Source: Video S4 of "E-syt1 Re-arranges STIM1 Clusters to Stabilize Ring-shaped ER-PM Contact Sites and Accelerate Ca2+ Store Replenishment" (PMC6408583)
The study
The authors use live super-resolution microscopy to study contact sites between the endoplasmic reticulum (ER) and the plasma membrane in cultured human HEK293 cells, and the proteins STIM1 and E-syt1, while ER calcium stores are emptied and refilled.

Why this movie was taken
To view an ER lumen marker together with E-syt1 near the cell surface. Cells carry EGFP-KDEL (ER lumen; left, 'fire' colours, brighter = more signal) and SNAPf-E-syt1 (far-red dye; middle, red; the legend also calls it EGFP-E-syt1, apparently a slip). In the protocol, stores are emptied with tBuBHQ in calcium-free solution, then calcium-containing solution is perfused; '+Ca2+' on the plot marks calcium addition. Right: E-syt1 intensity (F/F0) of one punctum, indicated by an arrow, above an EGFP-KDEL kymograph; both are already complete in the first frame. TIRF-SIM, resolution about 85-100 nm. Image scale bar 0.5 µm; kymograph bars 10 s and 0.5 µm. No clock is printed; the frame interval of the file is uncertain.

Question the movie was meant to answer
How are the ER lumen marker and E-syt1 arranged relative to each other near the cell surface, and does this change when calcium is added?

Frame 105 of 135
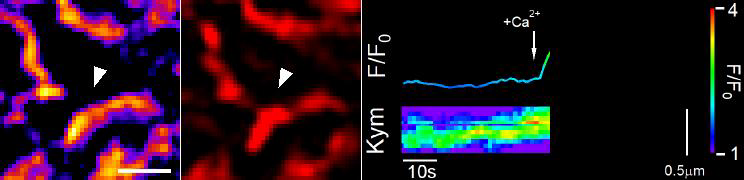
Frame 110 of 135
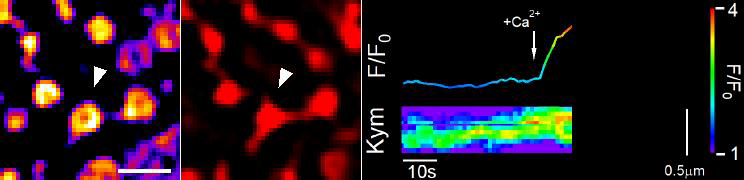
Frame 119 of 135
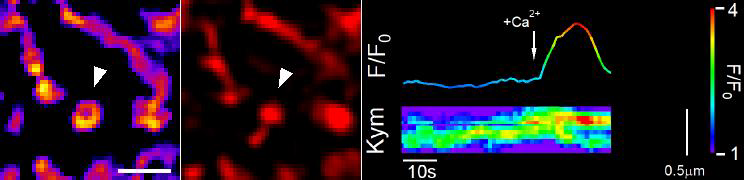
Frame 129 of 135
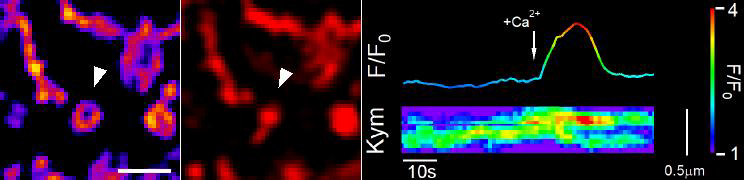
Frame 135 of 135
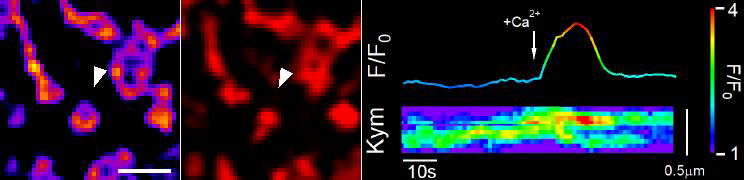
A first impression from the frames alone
The lumen hole is darkest after E-syt1 has fallen, so the ring behaves as if it has memory. Seen: the hole appears as E-syt1 approaches its peak (frames 110-112). Measured E-syt1 has lost most of its rise by about frame 119-123, yet the KDEL centre is darkest around frame 129 and only becomes shallower by frame 135. Inference: recruitment may start the structure, and something else may keep it. Other tethers, slow lumen refilling, or conversion of a flattened disc into a true fenestrated ring could do this. Low E-syt1 with a dark centre at the end fits the fenestration idea, although a residual E-syt1 core argues against a fully empty hole. Overall rim dimming makes the absolute darkness less certain than the centre-to-rim contrast.

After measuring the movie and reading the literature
ER ring outlasts peak, but its core stays
In one ring, the dark centre of the ER marker lasts about 15 seconds after the broad E-syt1 signal has mostly fallen, but a bright spot of E-syt1 is still in the hole all that time, so this movie does not show that the ring "remembers" a lost signal.

When calcium returns to a store-emptied HEK293 cell, an ER tubule near the surface rounds up and its lumen marker opens into a small ring around a spot of E-syt1. The first reader saw the hole darkest after E-syt1 had fallen, and suggested that the ring has memory. The test this needs, a ring followed after E-syt1 has left its centre, cannot be made on this ring, because E-syt1 does not leave.

The timing is partly right. The authors' E-syt1 curve peaks at frames 111-112 and has lost 80% of its rise by 119. The hole persists: centre-to-rim ratio is about 0.70 over 111-126, 0.62 at 127-130 and 0.86 at 131-135. Frame 129 is the minimum by three estimators. But that is a four-frame dip in a dimming ring near the resolution limit, and absolute contrast only falls, from 57 to 41 to 14 grey levels.

The late minimum is seen in 1 of 4 lobes of this cell. The second clear ring is deepest at frame 115, near the peak, with its E-syt1 core bright throughout. The two lobes whose core really dimmed (251 to 88, 222 to 118) kept no ring, though they had barely formed one.

The plotted curve is reproduced at r = 0.978 by averaging a disc of about 150 nm radius, the whole ring and its arms. Inside the marked hole, E-syt1 stays near 205-235 of 255 late on, against 60-131 at the same pixels before calcium, and above most pre-calcium maxima in the field. Display clipping hides how far the core fell from its peak.

So seen: a hole that outlasts the wide-area E-syt1 signal, with E-syt1 still in it. Untested: what keeps the centre dark. Core brightness does not set depth simply, since the hole fills at 131 with a bright core. Fenestration, other tethers, or ER bent away from the surface remain possible.

Other movies do not settle it. Late STIM1 rings in S2 lean towards memory but are noisy, and S3 tracking failed. No second KDEL movie exists.

The persistence is already plotted in the movie's kymograph, though not discussed in the text read. The nearest other paper opened found elongated cortical ER persisting after calcium readmission by electron microscopy. What is left is a caution for this one ring: its F/F0 curve reports a broad area and should not be read as E-syt1 leaving the centre.

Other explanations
1. Structural memory (fenestration, or E-syt2/3 or STIM1 holding the ring). For: depth does not drop when the wide E-syt1 signal loses 85-88% of its rise; S2 STIM1 rings detected more often late. Against: E-syt1 persists in the hole; the ring fills in within 1-2 frames at 131; 1 of 4 lobes only. About 10%. Needed tests, not possible here: ER-membrane marker and other tethers in the same ring, unclipped E-syt1, many rings.

2. Height, not absence: ER under E-syt1 bent away from the membrane, as drawn in Fig. 5c, so TIRF sees a dim centre. Compatible with the best explanation; no axial data to separate them.

3. Dimming, background clipping and SIM noise deepen the late hole. For: field and rim dim; hole near the 85-100 nm resolution; rim lopsided at 129 (sectors 56-130). Against: four consecutive frames. About 50% as the main cause of the dip itself, not of the ring.

4. Focus or drift: centre moves about 1 native px or less from 119 to 130 and the E-syt1 core brightens while KDEL dims, so a shared focus change is unlikely; a chromatic shift is not excluded.

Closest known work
Nearest: PMC6408583 (source, opened). Same rings, same trace and kymograph; lacks the timing comparison.

PMC8995094 (Henry 2022, passages opened): EM of HEK-293T; native cortical ER elongated by depletion stays elongated 2 min after calcium readmission; with tethers it persists but shortens. Same idea that remodelled cortical ER outlasts the trigger; fixed cells, no rings, no lumen marker. It also suggests that the source's E-syt1 brightening could be concentration in contracting ER.

PMC6314542 (Schroeder 2019, passages opened): live STED with KDEL shows dynamic nanoholes in ER sheets; no E-syt1 or calcium trigger.

PMC6863393 (yeast tricalbins; abstract only): E-Syt homologues form curved contacts.

Left as new: only that the published-style E-syt1 curve of this one ring reports a wide disc and not the hole.

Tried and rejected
Results against my reading: minimum at 129 in all three estimators; centre/rim does not track core E-syt1 (rho 0.29, p 0.18); over 111-130 the ratio is slightly lower when plotted E-syt1 is lower (rho 0.45, p 0.05), which is the first reader's direction, though over 111-135 it vanishes (rho 0.02, p 0.94). In S2 the detector found rings in 0 of 30 frames at the E-syt1 peak (142-171), 47% at 322-351 and 71% at 352-375, with ratio against E rho -0.23: direction of memory, but STIM1, noisy, solid blobs alternate with rings, and one object.

In S3 the ratio rises with E-syt1 (rho 0.47), but the detector lost the moving ring after frame 82 although rings are visible at 90, 96, 100, 110; neither its blanks nor that correlation is used.

Null: 0 of 34 pre-calcium frames ring-like in the main movie.

Failed attempts: plot digitisation in checks read wrong rows (correlations there meaningless), checks stopped on errors; a check is valid. Right-lobe tracking failed in checks (wrong start) and was redone in a check with hand-set anchors.

